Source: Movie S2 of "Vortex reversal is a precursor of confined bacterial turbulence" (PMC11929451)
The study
The authors confine a dense suspension of Bacillus subtilis (strain 1085) in about 400 isolated wells of different radii, filmed together, and combine this with simulations and theory to ask how confinement affects collective bacterial motion.

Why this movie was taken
It shows one example well from the radius series, with a radius of 44.6 µm according to the caption (not printed in the frames). The wells are 30 µm deep, moulded in PDMS and covered by a second PDMS membrane that lets oxygen through. Filming was with a 10× objective at 50 frames per second for 150 s. There is a single panel: the microscope image, with arrows for the velocity field measured by particle image velocimetry and a red/blue overlay for vorticity (local rotation), the two colours being opposite signs. Velocity and vorticity can appear to extend past the well edge because of the measurement box size and smoothing. The clock is in seconds; playback is real time. Scale bar 20 µm.

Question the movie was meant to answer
How do the bacteria move collectively in a well of this radius, and does the flow pattern change over time?

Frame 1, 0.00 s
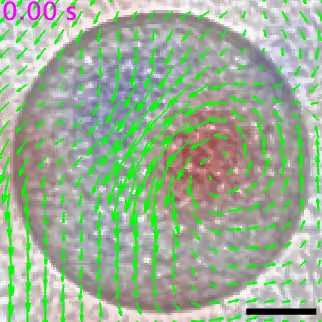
*Bacillus subtilis* is a rod-shaped bacterium a few micrometres long, driven by a bundle of rotating flagella powered by the proton-motive force. Its respiration needs oxygen, which the PDMS lid admits. Each cell is a "pusher", driving fluid outward fore and aft and drawing it in at its sides. In other dense suspensions, steric alignment between neighbouring rods and the flows they generate make cells swim in coherent groups, while these same flows destabilise long-range order and give swirling bacterial turbulence. A curved wall can stabilise this motion by guiding cells along it. The experiment asks whether a well about 89 µm across holds one vortex, several, or a pattern that keeps changing.

At the start, the cells already move collectively, but not as one centred vortex. They circulate counterclockwise around an off-centre core of strong vorticity, while a fast stream crosses the well along the core's flank and turns down toward the lower wall. On the stream's other side, vorticity has the opposite sign, but the arrows do not close into a second loop, so this is mainly shear, perhaps a forming or fading counter-vortex. Individual rods are not resolved, so their alignment is inferred, and one frame cannot show whether this state is stable.

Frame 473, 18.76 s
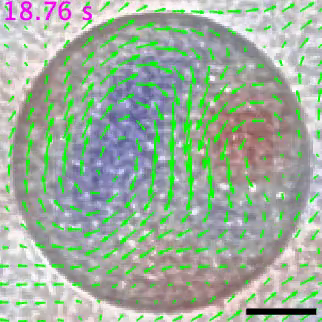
The bacteria keep rearranging their collective flow rather than settling into one stable rotation, and the leading sense changes within a few seconds. The opening counterclockwise vortex spreads through most of the well by 0.56 s, then shares it with a clockwise partner by 1.12 s. The cells circulate clockwise almost well-wide at 7.28 s and clockwise again, lower in the well, at 10.08 s. A counterclockwise vortex leads at 11.76 s, and near 17 s two clockwise vortices flank a counterclockwise one.

By 18.76 s the cells form an unequal counter-rotating pair: a large, elongated clockwise vortex beside a smaller counterclockwise one near the wall. Both drive the fast stream between them in the same direction, so they mesh like gears.

The wall guides cells into loops but does not lock them into one circulation. Pusher flows probably keep bending and breaking aligned groups, which then realign; individual cells need not reverse. The well's width is a doubtful explanation on its own, because in other work dense *B. subtilis* of another strain formed single swirls in wells up to 90 µm across (PMC8112864). Sustained fast flow argues against the cells running out of oxygen. Whether the switching is regular or irregular remains open.

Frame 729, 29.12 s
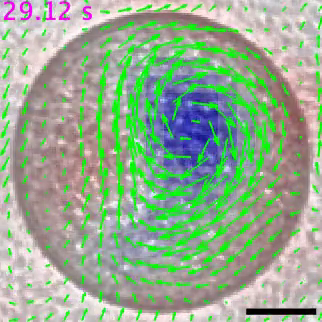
The bacteria dismantle and rebuild their circulation in about half a second, passing between vortex pairs, triplets and one dominant vortex. At 20.72 s the cells in the upper well show almost no net flow, with only a small clockwise vortex near the right wall; by 21.28 s they drive an intense counterclockwise vortex in the upper well above two clockwise ones. That vortex peaks near 21.84 s and is already weaker at 22.40 s. Clockwise rotation takes most of the well at 23.52 s, then pairs return, with the stream between them running up from 25.20 to 26.32 s and down at 27.44 s. A counterclockwise vortex leads at 28.28 s, yet by 28.84 s it has gone and an intense clockwise vortex stands in the upper right. At 29.12 s this off-centre vortex persists, with only weak opposing shear beside it and along the wall.

The rapid recovery suggests that the quiet spell was lost coordination, with swimming directions cancelling, rather than lost motility. Pusher-driven bending of the aligned stream probably feeds one vortex at its partner's expense, then undermines the winner. The same states recur in no fixed order, which favours irregular switching over a simple back-and-forth, but it is still unclear when vortices migrate and when they re-form.

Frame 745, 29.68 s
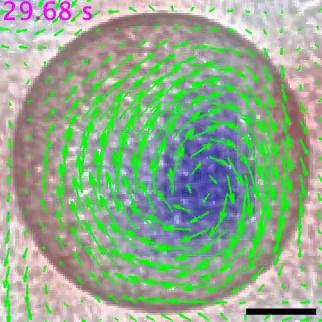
The bacteria keep the same clockwise vortex but shift its centre, and they recruit most of the well into it. Its core travels from the upper right, past mid-height, to the lower right, about 18 µm in 0.56 s, following the wall in the same sense as the cells circulate. This at least partly answers the earlier question: here the vortex migrates rather than dying and re-forming.

The core's vorticity becomes less intense while the circulation widens. The straight upward stream first tilts across the well, with a patch of opposite vorticity on its flank that never closes into a loop. By 29.68 s the stream has become a broad arc, leaving mainly opposing shear near the wall.

Neighbouring cells probably realign with this curved flow, spreading rotation outward, while asymmetric streams on the core's two sides shift the point around which cells turn. The core moves at about 30 µm/s, roughly a swimming speed, so collective reorientation and transport by the flow are plausible without individual cells reversing. It remains off-centre, so the wall has not locked it in place.

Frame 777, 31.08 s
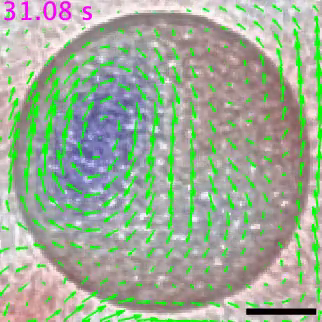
The bacteria let their well-wide circulation come apart into one half-well vortex, so the single-vortex state is transient. Until about 30.24 s they circulate clockwise around almost the whole well, but the core stretches and splits into two clockwise lobes at opposite ends. The lobe at the lower right then fades while the left one survives. The stream of cells, now crossing toward the right wall, kinks and turns upward at 30.80 s, giving opposite-sign vorticity at the bend. By 31.08 s the cells drive a compact clockwise vortex at the left, flanked by a downward stream. Weak upward flow along the right wall hints at a counterclockwise partner, not yet a clear closed loop.

The kink fits the bending instability expected of aligned pushers, perhaps helped by the wall deflecting the stream. The core's last shift is about 13–17 µm up the left side in 0.28 s, or roughly 50–60 µm/s. Dense *B. subtilis* swim collectively at about that speed in other work (PMC6203773), so transport by the flow could just account for it; local realignment that re-forms the core higher up is equally possible.

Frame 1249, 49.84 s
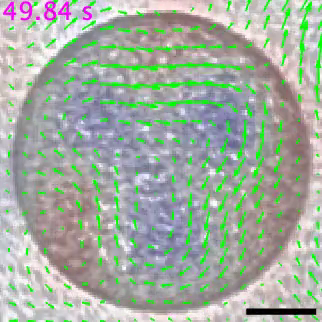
The bacteria keep reorganising without settling on one rotation sense or vortex number, and twice they fill most of the well with a single circulation. The half-well clockwise vortex regrows to nearly well-wide rotation by 32.20 s, then gives way by 33.04 s to a counter-rotating pair. By 34.16 s coordinated flow has weakened to two faint counterclockwise patches, but by 34.72 s these have become one broad counterclockwise loop, so this second quiet spell again looks like lost coordination rather than lost motility. A strong clockwise vortex holds the lower well at 37.24 s; about a second later, at 38.36 s, the cells circulate counterclockwise through most of the well. At 40.60 s a clockwise vortex leads again, ringed by alternating patches.

By 42.28 s these have faded to weak patches, and a new counterclockwise vortex grows at the upper right while the older one near the top has drifted left and died; the new one dominates at 43.68 s. A clockwise vortex leads at 46.48 s, and at 46.76 s a counterclockwise one stands beside it with a fast upward stream between them. At 49.84 s the cells circulate clockwise around a broad, slow centre, with vorticity split among three lobes.

The bending of aligned streams probably keeps seeding vortices where flows turn. These varied states weaken the idea of simple switching between two patterns and favour irregular rearrangement.

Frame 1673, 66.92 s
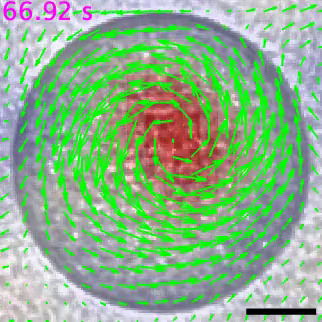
The bacteria swing between fragmented flow and well-wide rotation, and now drive their fastest flow so far. At 52.64 s they form about four patches of alternating rotation, with streams running between them. Counterclockwise rotation leads by 53.76 s, but at 55.44 s flow is weak again, and a clockwise vortex stands at the left at 56.00 s. From there the cells reach well-wide counterclockwise rotation by 58.24 s and a second strong counterclockwise vortex by 60.48 s. This order broke up too: a clockwise vortex occupied the lower well at 61.32 s, and counterclockwise-led pairs followed at 63.28 and 64.12 s.

At 66.08 s the cells are still split among four alternating patches, yet by 66.64 s one counterclockwise loop has taken nearly the whole well. The lower-left counterclockwise patch grows and moves inward at 66.36 s while its clockwise neighbour is pressed to the wall. At 66.92 s the vortex is centred only about 7 µm from the well's middle, around a tighter core than at 58.24 s. Opposite vorticity along the wall is shear where the flow slows, not a partner vortex. With no opposing streams, the cells' propulsion probably adds up around the loop, raising collective speed without faster individual swimming.

Well-wide rotation was clockwise near 30 s, so neither sense is fixed: the wall can organise nearly all the cells, but only briefly.

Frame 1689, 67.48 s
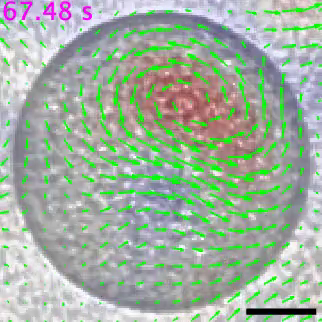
The bacteria lose their well-wide vortex almost as soon as it peaks, falling back to a smaller, slower counterclockwise vortex in the upper right. At 67.20 s they still circulate strongly, but flow along the lower wall is already fading. By 67.48 s speeds have dropped across most of the well and the lower-left cells show little net motion. The descending stream no longer follows the wall but cuts across mid-well, leaving opposite vorticity on its lower flank. Flow below still runs rightward, so this is shear, not a closed counter-vortex.

The core ends about 20 µm off-centre, moving first rightward, then upward, again in the same sense as the cells circulate. At this scale viscosity leaves no inertia to coast on, so flow drops as soon as cells stop pushing together. Bending of the aligned stream probably broke the loop. Some motion may also have turned into the well's 30 µm depth, which these in-plane arrows would miss.

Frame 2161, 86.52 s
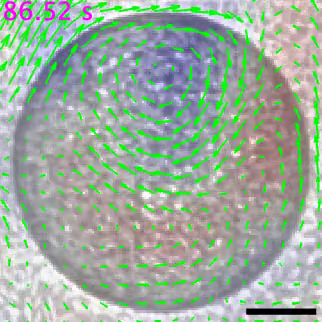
The bacteria keep passing circulation between a dominant vortex and counter-rotating pairs, with counterclockwise rotation leading most of the time but never for long. After a nearly still moment at about 68 s the counterclockwise sense returns; by 70.56 s a clockwise vortex holds the upper well, yet by 71.40 s the cells circulate counterclockwise almost well-wide. At 73.92 s a clockwise vortex sits near the well's centre but stays slow and narrow, flanked by opposing shear. A central core alone is therefore not enough for well-wide rotation; the outer cells must also join the same loop.

A clockwise-led pair drives its shared stream upward at 77.00 s, a counterclockwise-led one follows at 79.52 s, and at 80.08 s the clockwise partner leads again with the stream running diagonally downward. From about 80.6 s counterclockwise rotation grows steadily, taking most of the well near 82.5 s and still intense at 83.16 s, now with a clockwise neighbour, so motility remains strong. By 84.56 s the two are closely matched around an upward stream. At 86.52 s a clockwise vortex sits about 24 µm off-centre, above weak counterclockwise flow that curves along the lower and right walls and may be a partial partner.

Bending streams probably drive the exchanges. The leading sense can reverse within a second or hold for several, so these exchanges show no clear period.

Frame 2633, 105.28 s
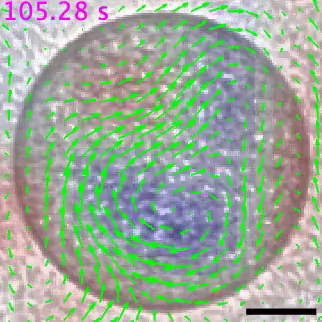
The bacteria again alternate between sharing the well among opposing vortices and joining one broad circulation, and clockwise rotation leads about two-thirds of the time. At 89.60 s they drive a compact, intense clockwise vortex with a counterclockwise partner, and both feed a stream toward the right wall. Rotation then reverses: by 91.84 s the cells circulate counterclockwise through most of the well, a vortex that shrinks to the left side by 92.68 s. At 95.76 s most cells circulate clockwise, about 11–15 µm off-centre, and clockwise flow keeps the lead until flow weakens near 100 s. Within that spell a pair much like the first is back at 99.12 s.

A counterclockwise vortex flares at 102.76 s before clockwise flow returns. At 105.28 s the cells drive a wide clockwise loop low in the well, with a second clockwise lobe where the stream turns down near the right wall. The opposite vorticity at upper left is only shear.

Two vortices give way to one and then return, so neither is stable here, and bending of the aligned streams probably tips the balance. Size alone may not explain this: another well of the same study, slightly wider by its own scale bar, kept one rotation sense throughout 150 s. Weaker alignment or activity in this well is a possible cause.

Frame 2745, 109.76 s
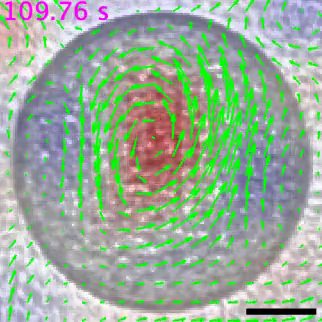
The bacteria repeatedly switch the leading rotation sense within about a second. Their wide clockwise loop breaks by 105.84 s into clockwise vortices on opposite sides, with a counterclockwise band between them. At 106.68 s they drive a counter-rotating pair that shares a fast stream toward the right wall, and at 107.52 s only slower, counterclockwise-led flow. A strong clockwise vortex forms by 108.36 s and drifts rightward. By 109.76 s the cells circulate counterclockwise about 6 µm from the well's middle, now swept upward on the right, where they were flowing downward 0.84 s earlier.

The counterclockwise flank at the left supplies this new vortex: its core lies about 22 µm left of centre at 108.36 s, moves to about 4 µm by 109.48 s and strengthens, while the clockwise vortex is pressed to the right wall and fades. Here the cells reverse by one partner displacing the other, without requiring individual reversals; bending streams probably carry the exchange. The remaining opposite vorticity at both sides is shear.

Such quick exchanges through varying intermediates do not establish a period.

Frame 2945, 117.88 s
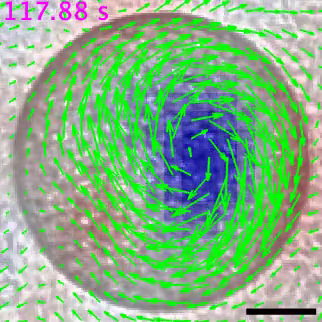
The bacteria reverse nearly the whole well's rotation within about 7 s, passing through paired and fragmented flow. At 111.16 s the counterclockwise vortex has spread to most of the well. By 111.72 s a clockwise patch has split it and briefly takes the lead; by 113.68 s the cells form a counter-rotating pair feeding a shared downward stream. Flow is weak at 114.80 s and falls into four alternating patches by 115.64 s. By 116.48 s a stretched clockwise vortex lies between two opposed diagonal streams, but it breaks into two clockwise lobes by 116.76 s.

The upper lobe then strengthens above a counterclockwise partner, and at 117.60 s it and the lower-right lobe are one elongated clockwise vortex spanning much of the well. At 117.88 s this is intense and well-wide, centred about 10 µm from the middle. Opposite vorticity by the right wall and at lower left is shear.

Probably the two same-sense lobes merged as the stream between them realigned, so more cells pushed the same way around; this raises collective speed within about half a second without faster individual swimming. The reversal runs through a pair and then four patches, not one partner simply replacing another, so it does not by itself support regular back-and-forth switching.

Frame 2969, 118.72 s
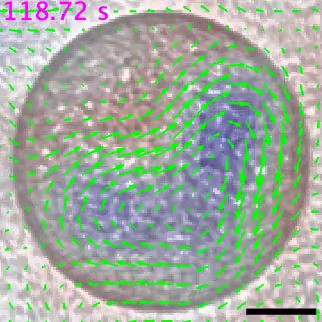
The bacteria lose their well-wide clockwise vortex within a second of its peak, first slowing and then buckling out of a circular loop. Until 118.44 s they still circle one core, which fades and drifts slightly toward the upper right. By 118.72 s the stream rising on the left turns inward at mid-height, then bends up and over before descending along the right wall. The loop is now kidney-shaped, with two weaker clockwise lobes, and the upper-left cells show almost no net flow. Opposite vorticity at the inward bend is not a closed vortex, though it could seed one.

This repeats the rapid collapse after the 66.92 s peak and the two-lobed splitting near 30 s, so strong single vortices seem inherently short-lived here. Because slowing precedes the visible kink, I would refine my view that bending alone breaks the loop: alignment probably frays first, or cells tilt into the well's depth, and in-plane bending then finishes it.

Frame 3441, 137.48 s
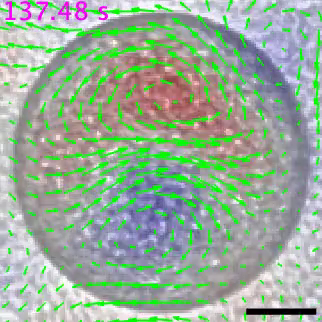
The bacteria divide the well between two counter-rotating vortices, after several brief spells of nearly well-wide counterclockwise rotation. The kidney-shaped loop first rounds up again into a clockwise vortex at 119.84 s, then dies; by 121.80 s a stretched counterclockwise vortex leads, with a small clockwise partner near the right wall. It fills most of the well at 123.20 s, yet flow is weak by 124.88 s. A clockwise vortex then forms at 126.00 s, and at 126.56 s counterclockwise rotation takes most of the well again, so this third quiet spell also looks like lost coordination. The calmest moment so far comes at 129.64 s, four patches at 131.32 s and a strong clockwise vortex at 132.72 s, before the cells circulate counterclockwise around most of the well near 136.4 s.

At 137.48 s both vortices feed one rightward stream across mid-well, which divides before the right wall and returns along it both ways. The counterclockwise vortex is somewhat the stronger, and the cores lie about 35 µm apart, some 40% of the well's width.

In other work *B. subtilis* of another strain formed single swirls in wells up to 90 µm across (PMC8112864), so room for two vortices is probably not the whole reason this pair forms. Counterclockwise flow leads about three-quarters of the time here, but the varied intermediates do not suggest a regular reversal.

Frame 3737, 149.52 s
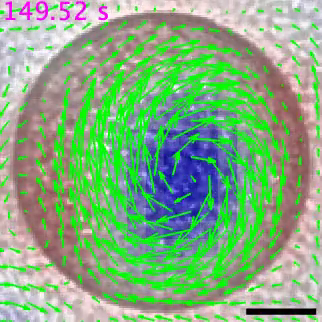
The bacteria pass from a vortex pair to one of the strongest well-wide rotations in the movie, and clockwise flow now leads for about 9 s, the longest hold on one sense so far. The pair first falls into several weak patches by 138.60 s, then re-forms by 139.44 s with its shared stream running upward instead of rightward. By 141.68 s the clockwise vortex is winning, and at 142.80 s it takes most of the well. Flow is slower and stretched at 143.64 s, nearly well-wide again at 145.04 s, then split into clockwise lobes, by 147.56 s one at the top and one at lower right, inside a common clockwise circulation.

The upper lobe then strengthens and moves down the right side, in the sense of its own rotation, while the lower one is gone by 148.12 s and a counterclockwise patch briefly appears beside it. By 148.96 s a single core lies at lower right, and at 149.52 s the cells drive one intense clockwise vortex about 7–9 µm off-centre, ringed by wall shear with no clear counterflow.

One lobe therefore takes over the well, perhaps absorbing the other, so that nearly every cell pushes around one loop. Two-lobed flow is not only a stage of collapse but can also precede order. Such vigour at the end argues against oxygen starvation. Both rotation senses recur well-wide, so the vortex does reverse, with no fixed period.

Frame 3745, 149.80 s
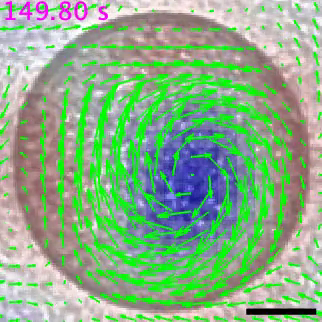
The bacteria hold the same well-wide clockwise vortex to the end of the movie, but begin to lose speed. Its centre stays about 9 µm from the well's middle, while flow weakens most in the streams rising on the left and crossing the upper well. These streams now follow the wall more smoothly, so the loop becomes rounder even as it slows. The opposite vorticity around it is still wall shear, with no second vortex.

In 0.28 s a cell swims only a small part of one lap, so the uneven slowing probably reflects local loss of alignment or tilting into the well's depth rather than cells leaving the loop. Slowing without a kink resembles the start of the collapse near 118.5 s, but the recording ends before any breakup. Overall, the movie shows this well repeatedly exchanging single vortices of either sense for pairs or fragmented flow, without establishing a fixed period.

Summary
*Bacillus subtilis* cells swim as pushers, each driven by rotating flagella. Packed together, they probably align and stir the fluid jointly, while the same flows bend aligned streams and the curved wall guides them back into loops. Here these effects never settle. The cells began around an off-centre counterclockwise vortex (0 s), formed unequal pairs (18.76 s), then circulated clockwise almost well-wide near 30 s before shrinking to a half-well vortex by 31.08 s. Nearly well-wide rotation returned many times, in both senses: counterclockwise at 58.24, 66.92, 71.40, 82.5, 123.20 and 136.4 s, clockwise at 32.20, 117.88, 142.80 and 149.52 s. These strong spells lasted about a second or less and broke into pairs, triplets, four patches or weak flow. Motility persisted throughout, so the changes probably reflect coordination rather than oxygen loss.

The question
The movie shows that this well holds no stable pattern. Sampled every 0.28 s, one sense clearly dominates the flow in nearly half of the moments and the two are close to balanced in about a fifth. The net rotation changes sign dozens of times, typically every 2–3 s, with neither sense favoured overall. It loses most of its memory within 1–2 s and shows no dominant period, so the reversals are irregular rather than an oscillation.

This does not look like a well that is simply too wide for one vortex. By its own scale bar its radius is about 43 µm, slightly under the stated 44.6 µm, while another recording from the study, of a well of about 45 µm, kept one rotation sense for the full 150 s, as measured in the same way; the radius label may not belong to this recording. In other work *B. subtilis* of another strain formed single swirls in wells up to 90 µm across (PMC8112864). Weaker alignment, activity or density here, or tighter confinement, are possible causes that the frames cannot separate.

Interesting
1. The cells slow before their loop visibly kinks (117.88–118.72 s), and slow again at 149.52–149.80 s, where the recording ends. Alignment may fray first, or cells may tilt into the 30 µm depth. I am moderately sure of the order, unsure of the cause. Test: fast three-dimensional imaging of sparse fluorescent cells, or shallower wells.

2. Cells go quiet in part or all of the well, then recover within about 0.5–1 s (20.72, 34.16, 124.88 s). At 66.08 s four weak patches became a well-wide vortex in about 0.6 s. This suggests swimming directions cancel rather than motors stopping. Fairly sure, though individual cells are unresolved. Test: track labelled cells or flagella through quiet spells.

3. Rotation reverses in more than one way. At 108.36–109.76 s a counterclockwise flank moved inward and displaced its clockwise partner; at 115.64–117.88 s the cells passed through four patches before clockwise lobes joined. Off-centre cores can also travel in the sense of their own circulation (29.12–29.68, 67.20–67.48, 147.56–148.96 s). Few clear cases, so tentative. Test: track cores through the full 50-frames-per-second record and many wells.

